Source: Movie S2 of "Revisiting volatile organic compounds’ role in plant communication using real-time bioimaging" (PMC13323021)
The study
The authors grow Arabidopsis (Col-0, which makes no detectable green leaf volatiles) in a Petri dish split by a porous divider. Insects feed on "Emitter" plants on one side; undamaged "Receiver" plants on the other side share only the air and are imaged by time-lapse.

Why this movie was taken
It follows a Receiver carrying YFP under the promoter of VSP1, an insect-stress marker gene, while diamondback moth larvae (six per experiment) are with the Emitters, apparently wild type. Neither Emitters nor insects are in view. One three-week-old whole plant is seen on a fluorescence stereomicroscope, with the plant shape cut out using chlorophyll autofluorescence. Colour appears to be a false-colour scale of YFP intensity (dark purple low, yellow high; no key is shown). The first frame was recorded before larvae were added. 20 frames; the interval is not stated for this movie and no clock is printed. Scale bar 5 mm.

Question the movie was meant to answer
Does VSP1 reporter fluorescence in the undamaged plant change over the recording, and if so when and where?

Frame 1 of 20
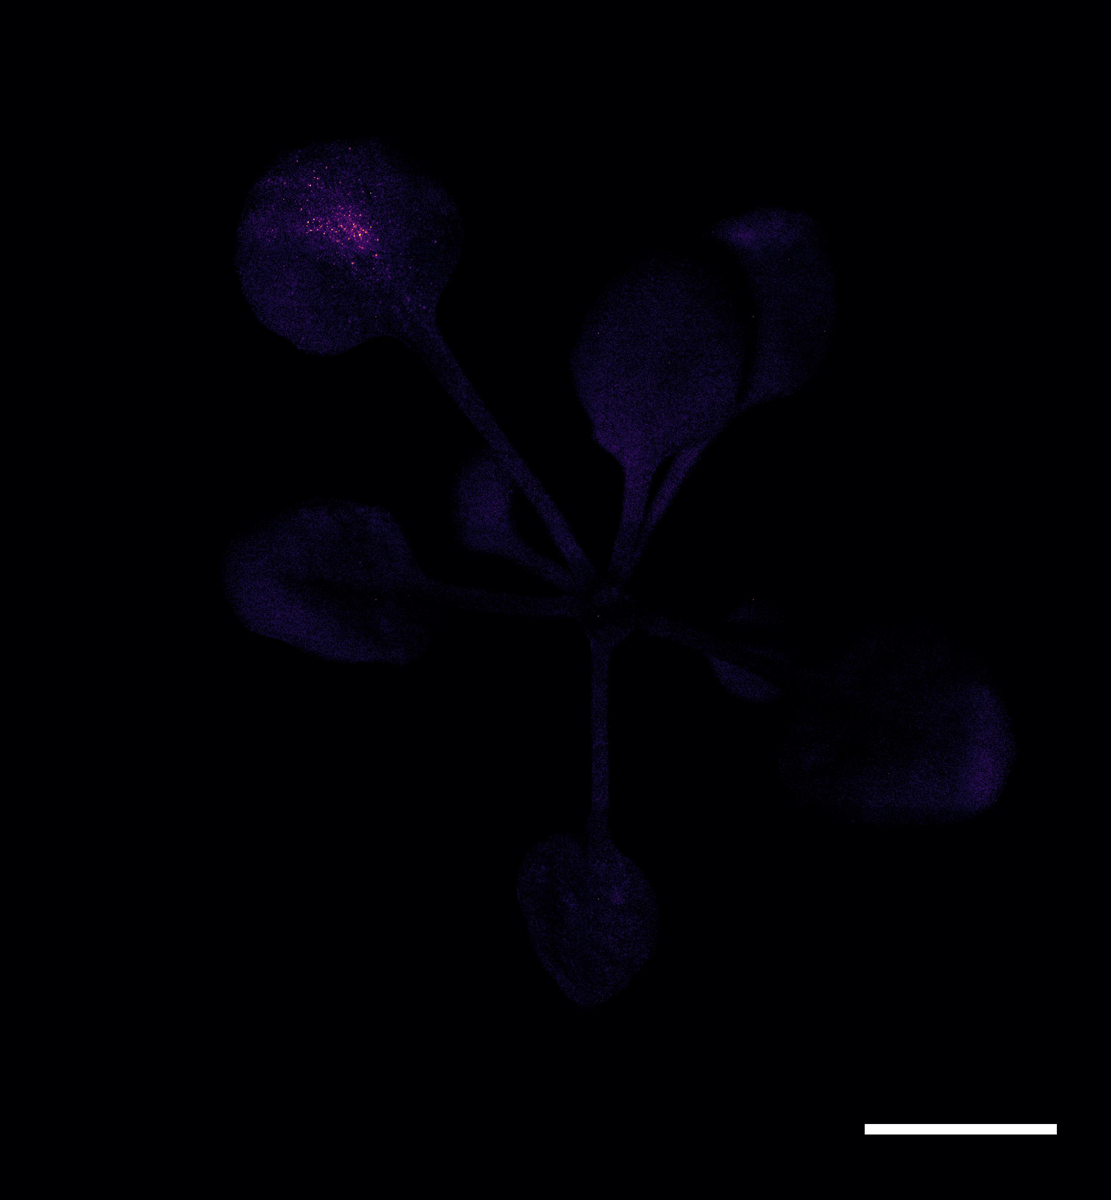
The Receiver is an undamaged, three-week-old Arabidopsis rosette, its stalked leaves radiating from a central shoot apex, sharing only air with the Emitters. Its reporter reads out VSP1 promoter activity. From other work, VSP1 is a jasmonate-responsive gene: when leaf cells accumulate JA-Ile, the receptor COI1 targets JAZ repressors for destruction, freeing MYC transcription factors to switch on defence genes. YFP must then be transcribed, translated and matured, so fluorescence lags behind the signal and, if the protein is stable, reflects accumulated expression. Because Col-0 makes no detectable green leaf volatiles, the experiment asks whether anything else in the air from attacked neighbours can trigger this pathway.

The plant is now at its pre-larval baseline. VSP1 reporter output is near the floor in most blades and petioles, and visible mainly after brightening; some of this faint signal could be residual autofluorescence. One leaf already differs: a speckled cluster in its blade, fading towards the petiole, suggests that scattered cells there express VSP1. Since no larvae are present, herbivore-induced volatiles cannot explain it. Handling, local stress or patchy basal expression are possible causes. Any later response must be judged against this uneven start, leaf by leaf.

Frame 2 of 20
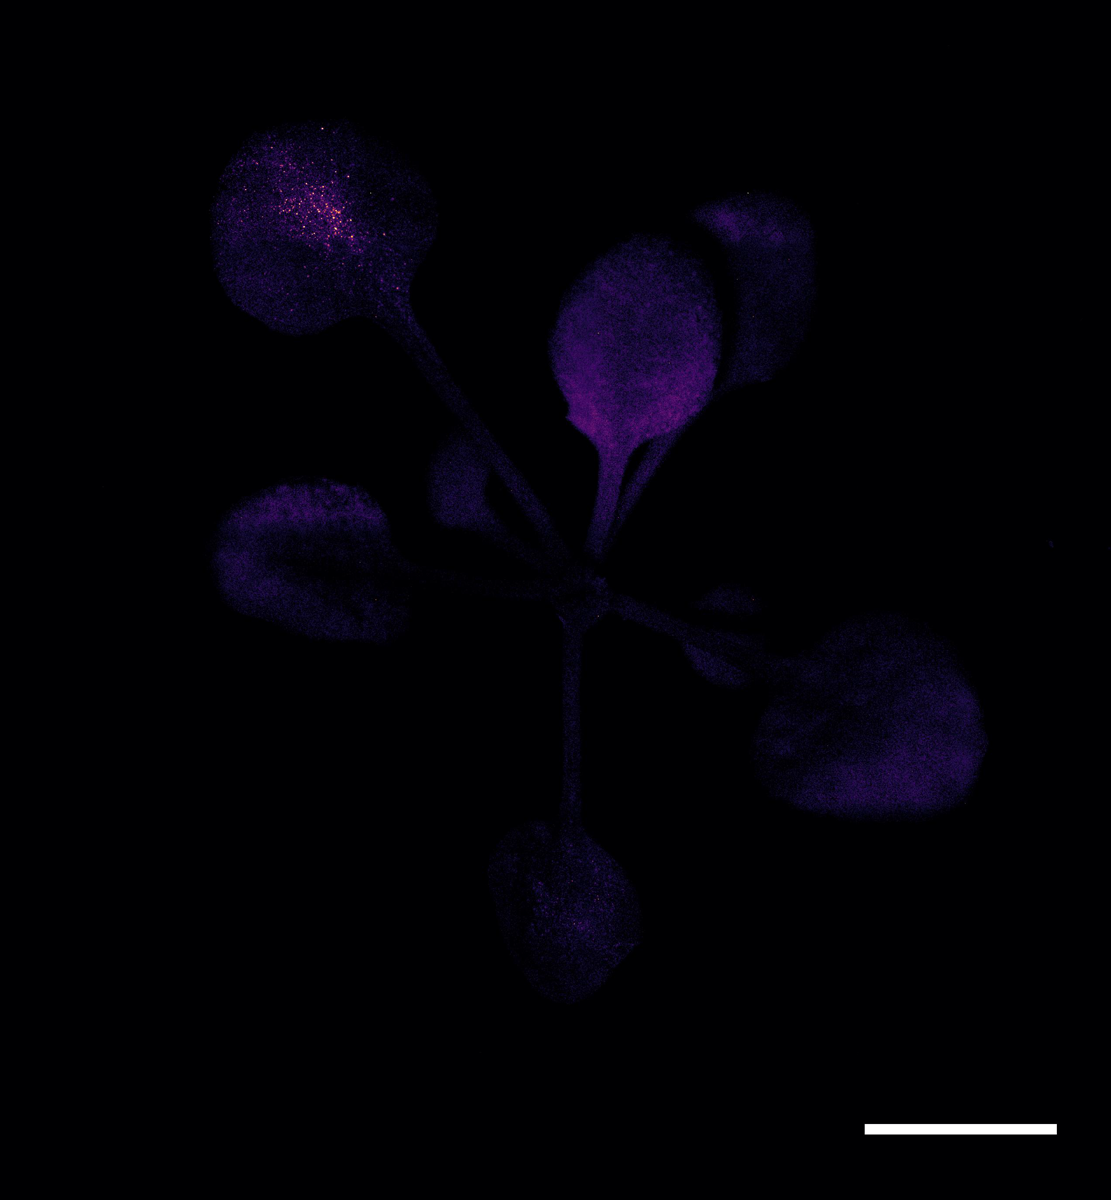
One leaf of the Receiver now gives a higher VSP1 reporter signal while most of the rosette stays near baseline. In the oval blade beside the partly hidden leaf, YFP rises smoothly across the tissue, most at the blade base and into the petiole. Because the smaller leaf, the shoot apex and other petioles do not brighten with it, a uniform illumination change is unlikely. The diffuse pattern suggests many cells raising promoter output modestly, unlike the pre-existing speckled cluster, which persists with little change and so looks like a separate, older patch of expression.

One margin of another leaf and part of a third blade also gain faint signal, but these leaves have shifted slightly, so tilt or focus could contribute there and even in the oval leaf. If larvae are now feeding, an airborne cue activating jasmonate signalling is possible, but handling when they were added could do the same. Continued rise would favour real induction, though not identify its cause.

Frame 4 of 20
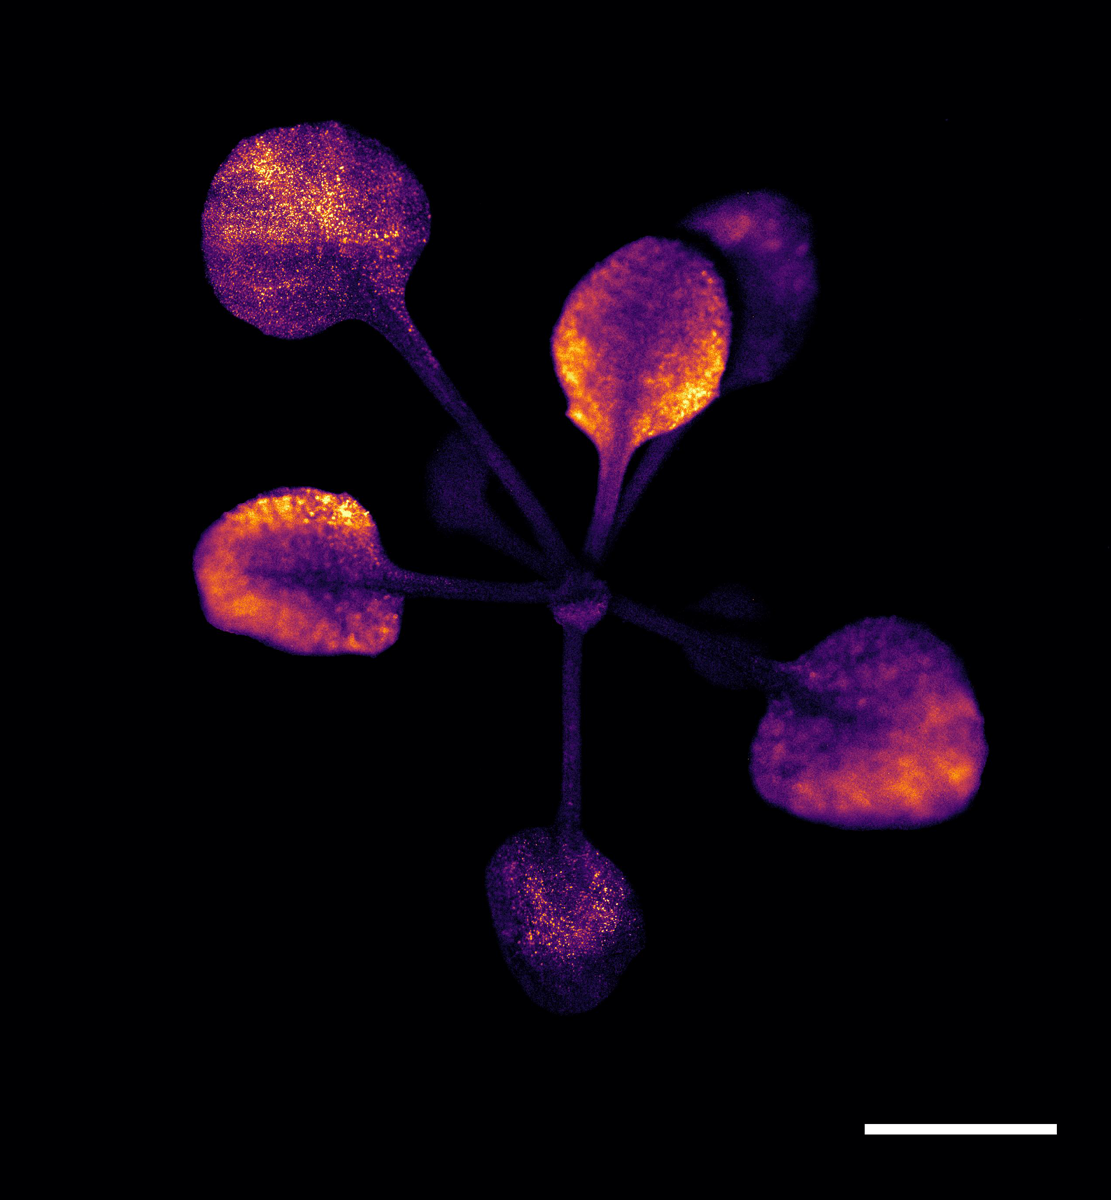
The Receiver now switches VSP1 on across most of its expanded leaves. The oval leaf leads, and its YFP climbs in successive steps, strongest along the basal flanks and continuing into its petiole; two other broad blades follow, mainly in the outer lamina, while their midvein regions and the other petioles stay low. Lamina cells therefore appear to respond more than tissue around the main veins. A small organ beside the shoot apex, probably an emerging leaf, also lights up, so induction isn't confined to expanded blades. The small, shorter-stalked leaves, probably cotyledons, barely change, which argues against a global brightness shift.

The scattered cluster was not simply a separate, older patch, as I suggested: it intensifies and active spots spread across that blade, while another leaf gains similar central speckles. More cells are apparently crossing the expression threshold. The straight edge across the first blade is probably an imaging seam.

Sustained, multi-leaf induction fits jasmonate signalling triggered by an airborne cue, with leaf age or gas uptake perhaps setting local sensitivity. Handling, enclosure or daily rhythms remain possible without a larva-free control.

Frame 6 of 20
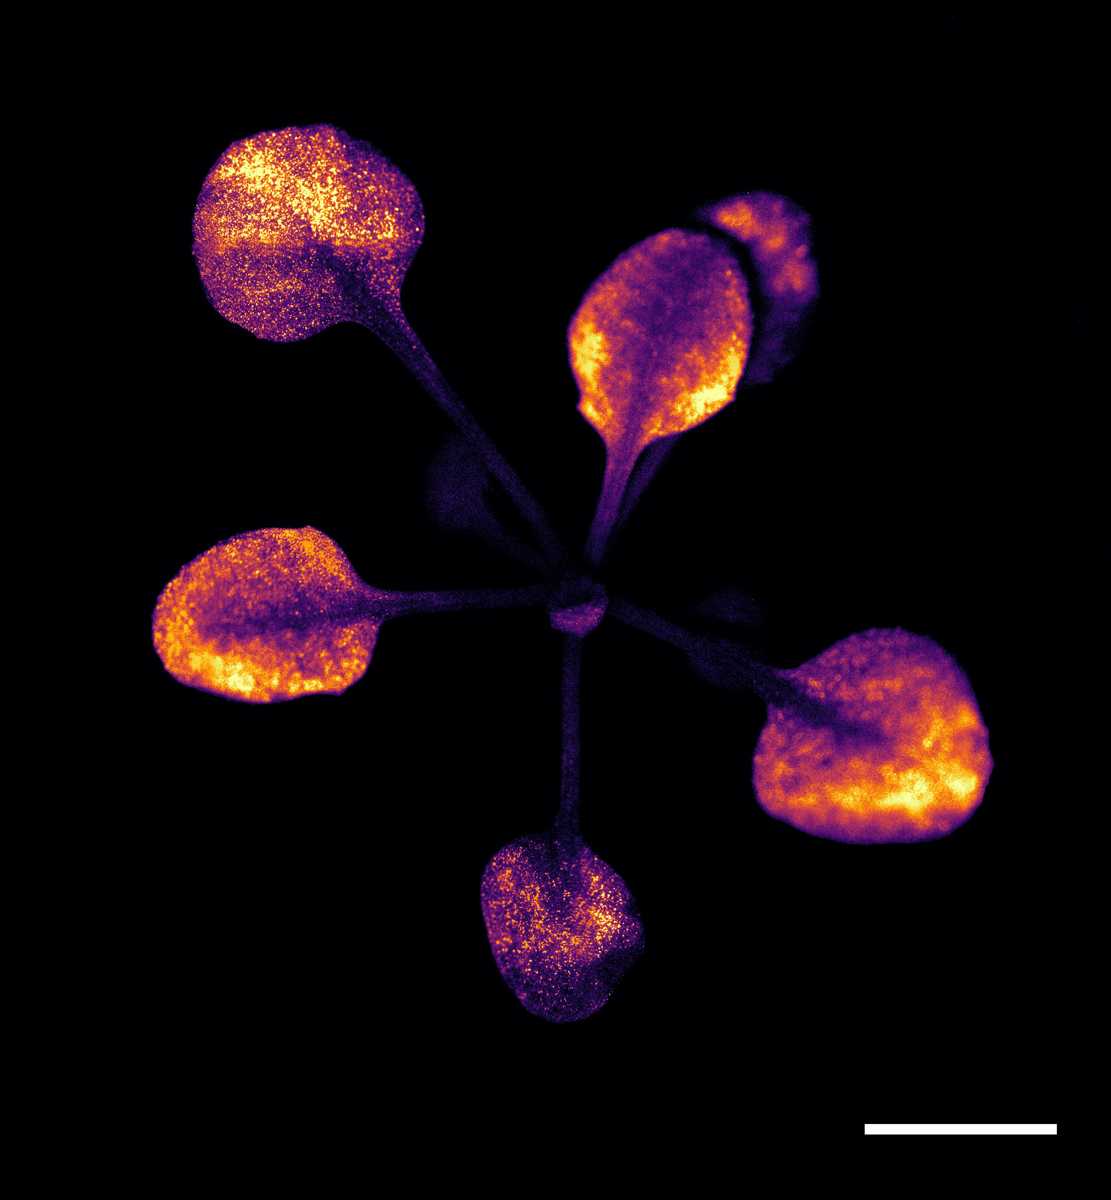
The Receiver's VSP1 response is spreading to more leaves and deepening in most of those already responding, as expected if YFP synthesis outpaces its loss. The broad leaf opposite the speckled one gains strongly in its outer lamina, the partly hidden leaf joins in as patches, and active spots multiply in both speckled blades. The early-responding oval leaf gains once more and then stalls, so its synthesis and loss may already be coming into balance; few of its cells are bright enough for display saturation to explain the stall. The leaves are therefore out of step, probably because they differ in age, exposure or jasmonate competence.

Midvein regions, most petioles and probable cotyledons stay low, so induction remains mainly in the lamina. The exceptions are the oval leaf's petiole, still well above its start, and the probable emerging leaf by the apex, which strengthens further.

One leaf swings and appears to extend outward, probably lowering its blade, while its strongest signal passes from one margin to the other. Tilt could cause this, so it need not be a travelling signal. Its texture also becomes grainier, so my earlier contrast between diffuse and speckled expression may partly reflect focus. The rise still doesn't identify the trigger.

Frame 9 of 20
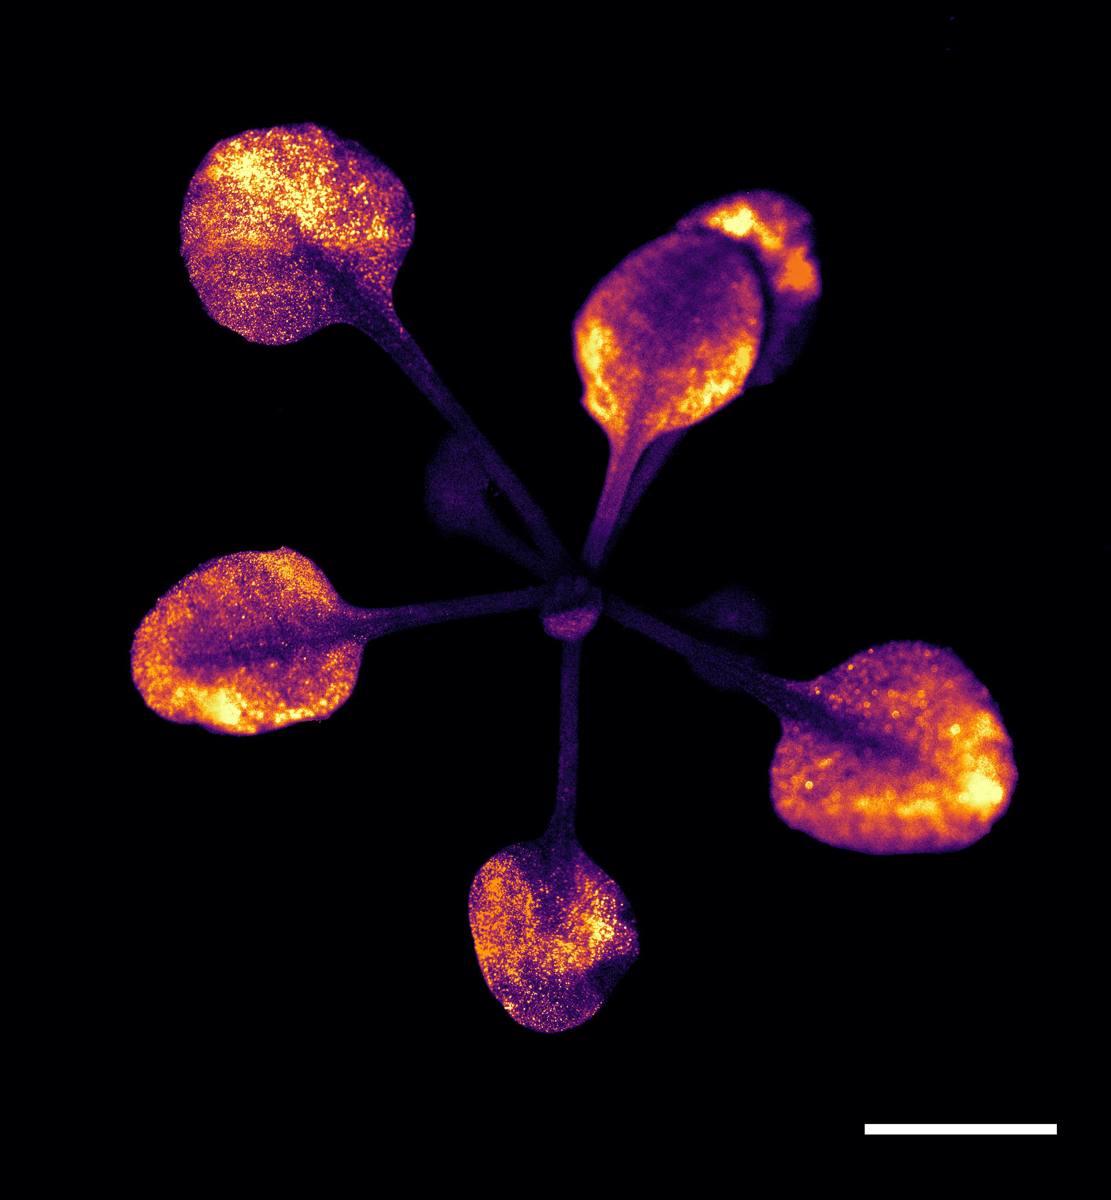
The Receiver's VSP1 response reaches its broad maximum as it shifts from spread toward consolidation, because late leaves keep catching up while early ones have levelled off. The smaller speckled leaf gains most: active spots fill in one half of its blade and the older bright region intensifies, yet the tissue along its midvein stays low. The partly hidden leaf also strengthens at its exposed end, until one patch becomes flat-topped, a sign that the recording has clipped and hides further gain there. In contrast, the oval and large speckled leaves hold roughly steady, so YFP synthesis there may now only balance its loss. This staggered timing suggests that each leaf has its own threshold or exposure.

The two broad side leaves mainly redistribute signal, concentrating it near one margin; as both also move outward, tilt may contribute. One now shows discrete bright points, enlarged by defocus, supporting patchy expression even in lamina that looked smooth. Probable cotyledons and most petioles remain low; the oval leaf's petiole and the probable emerging leaf by the apex hold a raised signal. The movement could reflect growth or daily leaf movements.

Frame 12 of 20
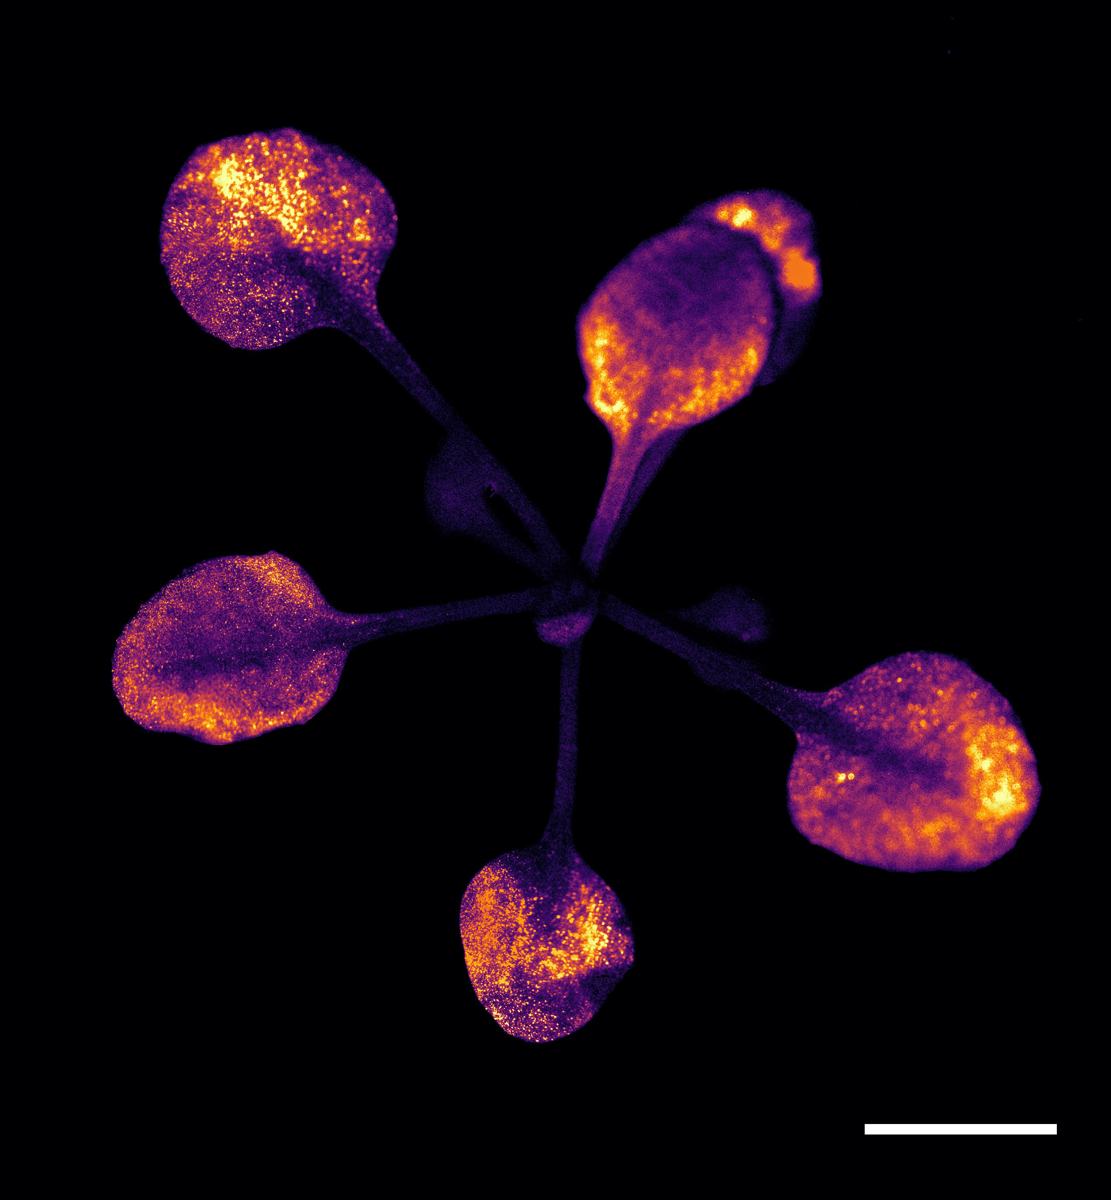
The Receiver's VSP1 response is past its maximum and beginning to recede, unevenly between leaves. The broad leaf nearest the large speckled blade steadily loses its bright margin, falling by about a quarter, and the opposite leaf loses part of its outer band, so the redistribution I described there has become a net loss. The large speckled and oval leaves weaken less. Part of the drop comes in one step shared by all blades at frame 10, which the smaller speckled leaf regains at once, so illumination or focus probably adds to it. After that step only the broad leaf keeps falling clearly. The partly hidden leaf seems to hold, but its clipped patch could conceal a loss.

YFP loss may now exceed synthesis where signal falls. In other work, JA-Ile also induces new JAZ repressors, which reset the pathway, and CYP94 enzymes oxidise the hormone (PMC4473988); either might be reducing promoter activity here. The fading blade barely changes in visible area, so growth can dilute its YFP only slightly, though tilt and focus could contribute. Adjacent bright points resolve near the opposite blade's base, reinforcing patchy expression. Midveins, most petioles and the probable cotyledons stay low, apart from a faint spot appearing at one cotyledon's tip. Whether the airborne cue itself is waning cannot be told.

